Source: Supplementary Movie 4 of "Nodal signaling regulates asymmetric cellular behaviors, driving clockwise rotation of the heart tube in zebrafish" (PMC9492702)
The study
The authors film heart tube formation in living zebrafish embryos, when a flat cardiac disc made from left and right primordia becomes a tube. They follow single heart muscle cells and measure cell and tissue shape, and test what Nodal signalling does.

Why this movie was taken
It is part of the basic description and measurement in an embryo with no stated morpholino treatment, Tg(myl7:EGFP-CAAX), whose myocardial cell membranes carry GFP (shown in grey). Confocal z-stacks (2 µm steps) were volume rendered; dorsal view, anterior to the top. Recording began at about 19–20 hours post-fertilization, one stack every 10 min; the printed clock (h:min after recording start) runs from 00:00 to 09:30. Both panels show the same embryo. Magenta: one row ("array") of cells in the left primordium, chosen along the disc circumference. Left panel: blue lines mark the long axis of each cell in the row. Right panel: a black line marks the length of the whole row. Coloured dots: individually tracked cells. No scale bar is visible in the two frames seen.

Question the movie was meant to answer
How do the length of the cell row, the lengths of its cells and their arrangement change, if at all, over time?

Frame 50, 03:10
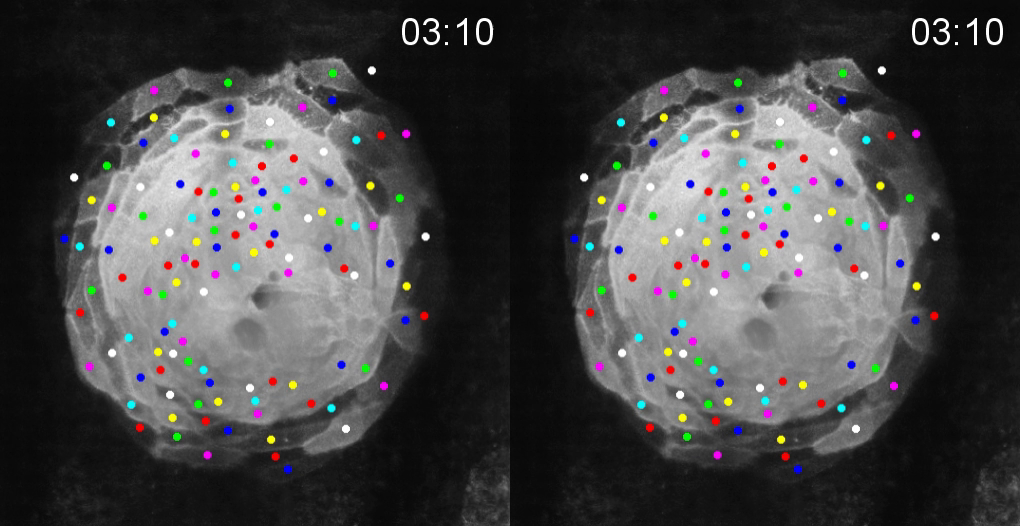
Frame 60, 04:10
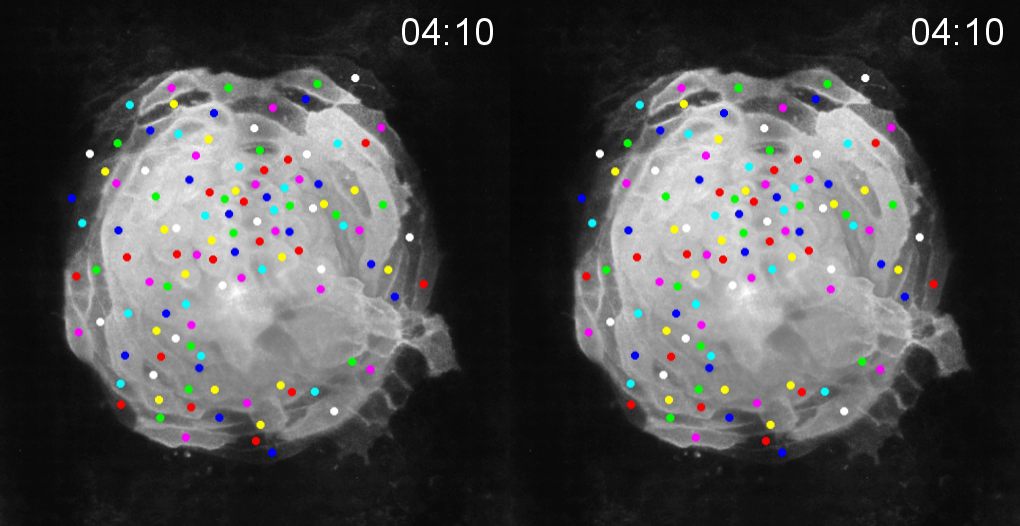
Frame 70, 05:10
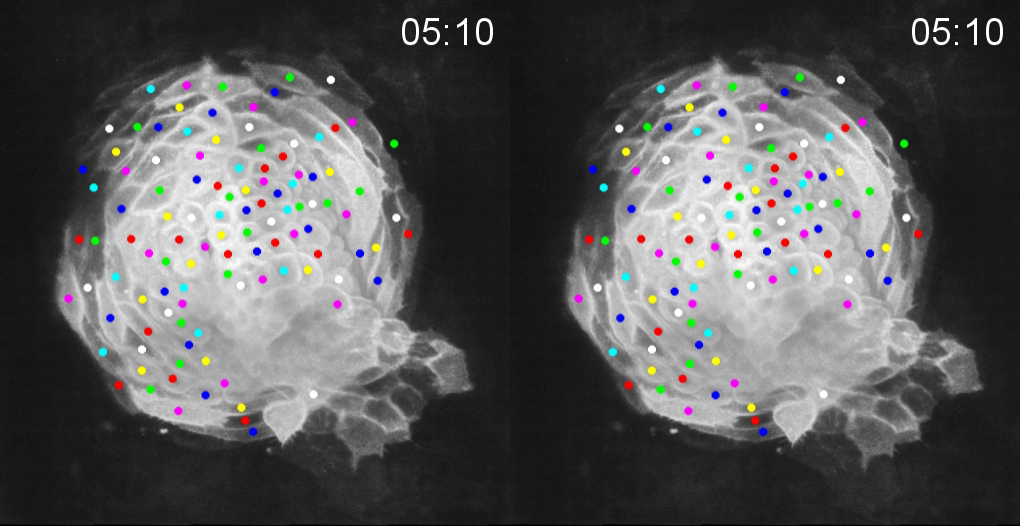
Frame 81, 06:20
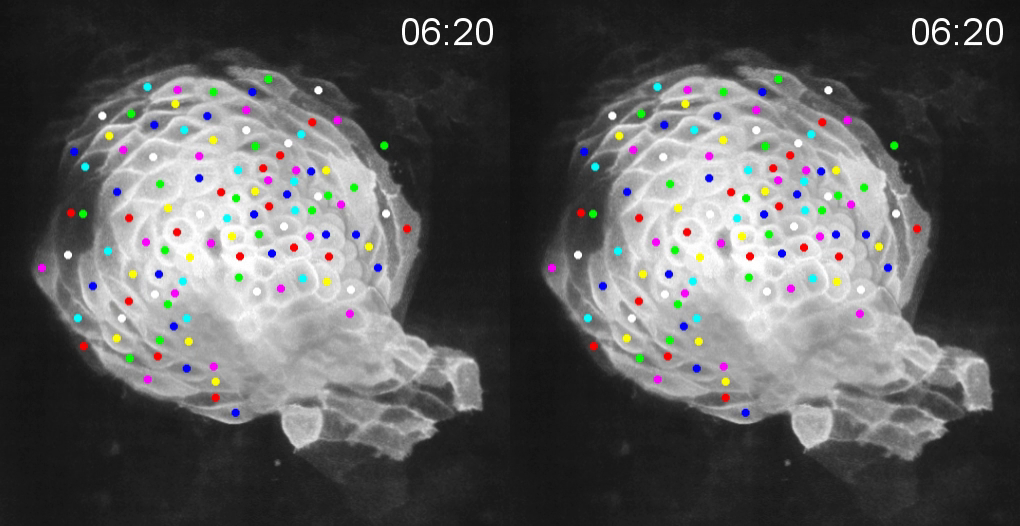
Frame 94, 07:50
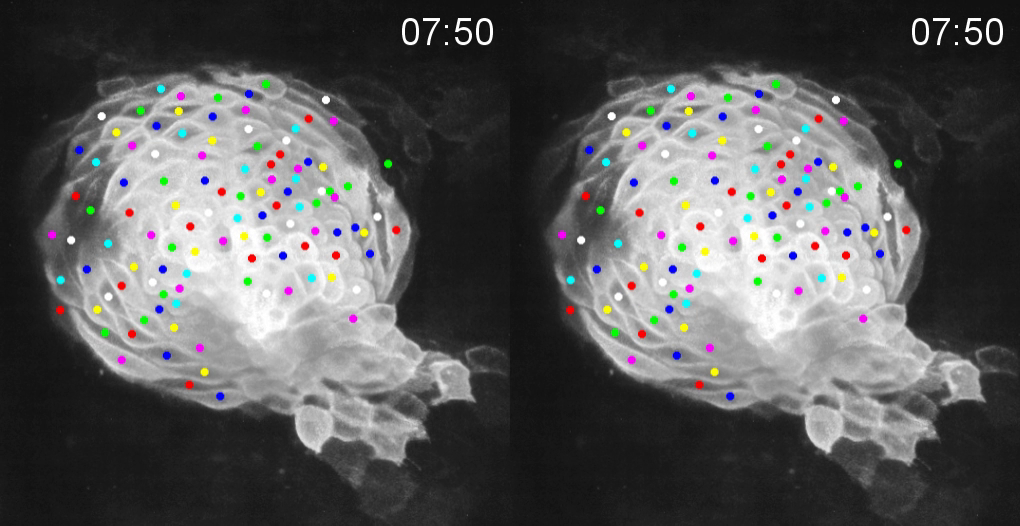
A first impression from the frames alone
A loose, gap-rich myl7-positive cell group forms beyond the right posterior edge. Seen: crossing strands appear at the right margin at 03:10. They become a projection at 03:20-04:00, then separate angular cells with pointed outer edges and dark gaps. By 09:30 the cluster is longer and holds more visible cells. It stays attached while the disc edge draws headward and leftward. Known: progenitors at the arterial pole differentiate late. Inference: a late myocardial population switches on the reporter while loosely packed and attached to neighbouring tissue, and may anchor the future arterial end. Unmasking as the disc edge moves away is the main alternative.

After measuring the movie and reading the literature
Late-lighting heart cells at the future outflow end
As the flat heart disc rolls into a tube, more labelled cells appear beyond its right rear edge, and the two I measured brightened gradually; the source paper already reports newly labelled cells joining this end of the heart.

The deciding tests - depth tracking, a lineage marker, a label for all membranes, force measurement - cannot be run on these flat renderings. What follows is limited by that.

A heart disc that rolls into a tube also gains cells at its ends. The first reader saw angular GFP-positive cells gather beyond the right posterior edge. They are real: one or two at 03:40-03:50, about six at 04:10, roughly fifteen by 09:30, by a single eye count. The cluster reaches farthest right near 07:00, then draws back.

The stated start, 03:10, coincides with a fall in black level from 38 to 12, and gamma was altered in rendering. The abruptness is therefore partly display.

Newly labelled or uncovered? For the first strands I cannot tell. Two later sites, chosen by eye, both brightened. A far-right window beyond the thresholded tissue rose from about 1 to 26 grey levels above background by 07:50. A posterior cell reached 26-35 above its surroundings by 09:30, but against one reference it first fell from 18 to 6. Cells rising from deeper slices could look alike.

The "gaps" remain unsettled. Two of two measured interiors lay above outside tissue (42 and 36 against 12-14), yet neither brightened steadily, and haze from bright rims could explain them. Some notches later held rounded dim cells (by eye). A patchy sheet and a loose group both remain possible.

A similar cluster is clear in two of four other embryos: both with a fused heart, neither with cardia bifida. In the untreated embryo of Movie 1 it lies at the right posterior end. In the spaw morphant, whose tube stays in the midline, it lies on both sides. In these few embryos it goes with the arterial end rather than with the right side. The bifida movies show little or none. Movie 5 repeats this same embryo.

The source paper already states that 30-50 newly GFP-expressing cells join the periphery and the arterial pole within 10 h, and Figure 5a leaves this cluster uncoloured. The nearest independent paper I opened, PMC5962599, describes a progenitor sheath continuous with this pole; PMC5125711 followed photoconverted neighbours into the heart. Figure 3 and the supplementary figure pages were not viewed.

Late differentiation is thus supported but already reported. Second-heart-field identity is inferred; looseness is unsettled; anchoring is untested. The remaining question, whether the label comes on patchily within one sheet, is small.

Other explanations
1. Unmasking of labelled epithelium: about 10% for the whole cluster, about 40% for the strands at 03:10-03:50. For: the right primordium involutes and becomes hidden. Against: slow brightening of the far-right site.
2. Display artefact: real for the sharpness at 03:10, about 3% for the whole. Between 05:00 and 09:30 the black level has no further abrupt step.
3. Cells rising from deeper slices: about 15%. Would also brighten gradually; no depth data.
4. Truly loose, gap-separated cells: about 40% as a description of packing. For: angular outlines, dark spaces in Movie 7, and no steady brightening of the 2 measured interiors. Against: both interiors lie above outside tissue; some notches are later filled (by eye).
5. Anchor or tension: about 10%, untested. Pointed corners are also expected where labelled cells meet unlabelled neighbours.

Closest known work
PMC9492702 (source; opened): same embryo, same cells, newly GFP-expressing cells at the arterial pole stated and counted. Nothing on packing in the passages read.
PMC5962599 (Felker 2018; passages opened): nearest independent paper. A tbx1-reporter sheath, continuous with the prospective arterial pole, gradually differentiates into ventricle. Differs by using a tbx1 reporter and lineage tracing rather than a myl7 membrane label.
PMC5125711 (Cyp26; passages opened): nkx2.5:Kaede cells photoconverted beside the tube at 24 hpf join the heart by 48 hpf.
PMC5247716, PMC7819464, PMC11535409, PMC5379109: abstracts only, from searches.
Left as new: only an untested possibility about how patchy the label onset is and how the cells are packed.

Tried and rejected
Area-above-threshold score in the spaw movie: left window 0.30 falling to 0.03, then 0.11; right 0.52 falling to 0.01, then 0.19. Uninformative, because the windows contained the disc. A wider far-right window rose from 2 to 21 and fell to 3 by 09:30; bright tip cell and leftward movement mixed in, so a narrower one was used. Right-edge values before 03:10 were spoiled by bright background. Frames with no change were left out. A folder (other5) that I had not opened within the allowance was visible on disk and was not used. Three searches on packing, polarity and epithelial organisation found nothing closer.

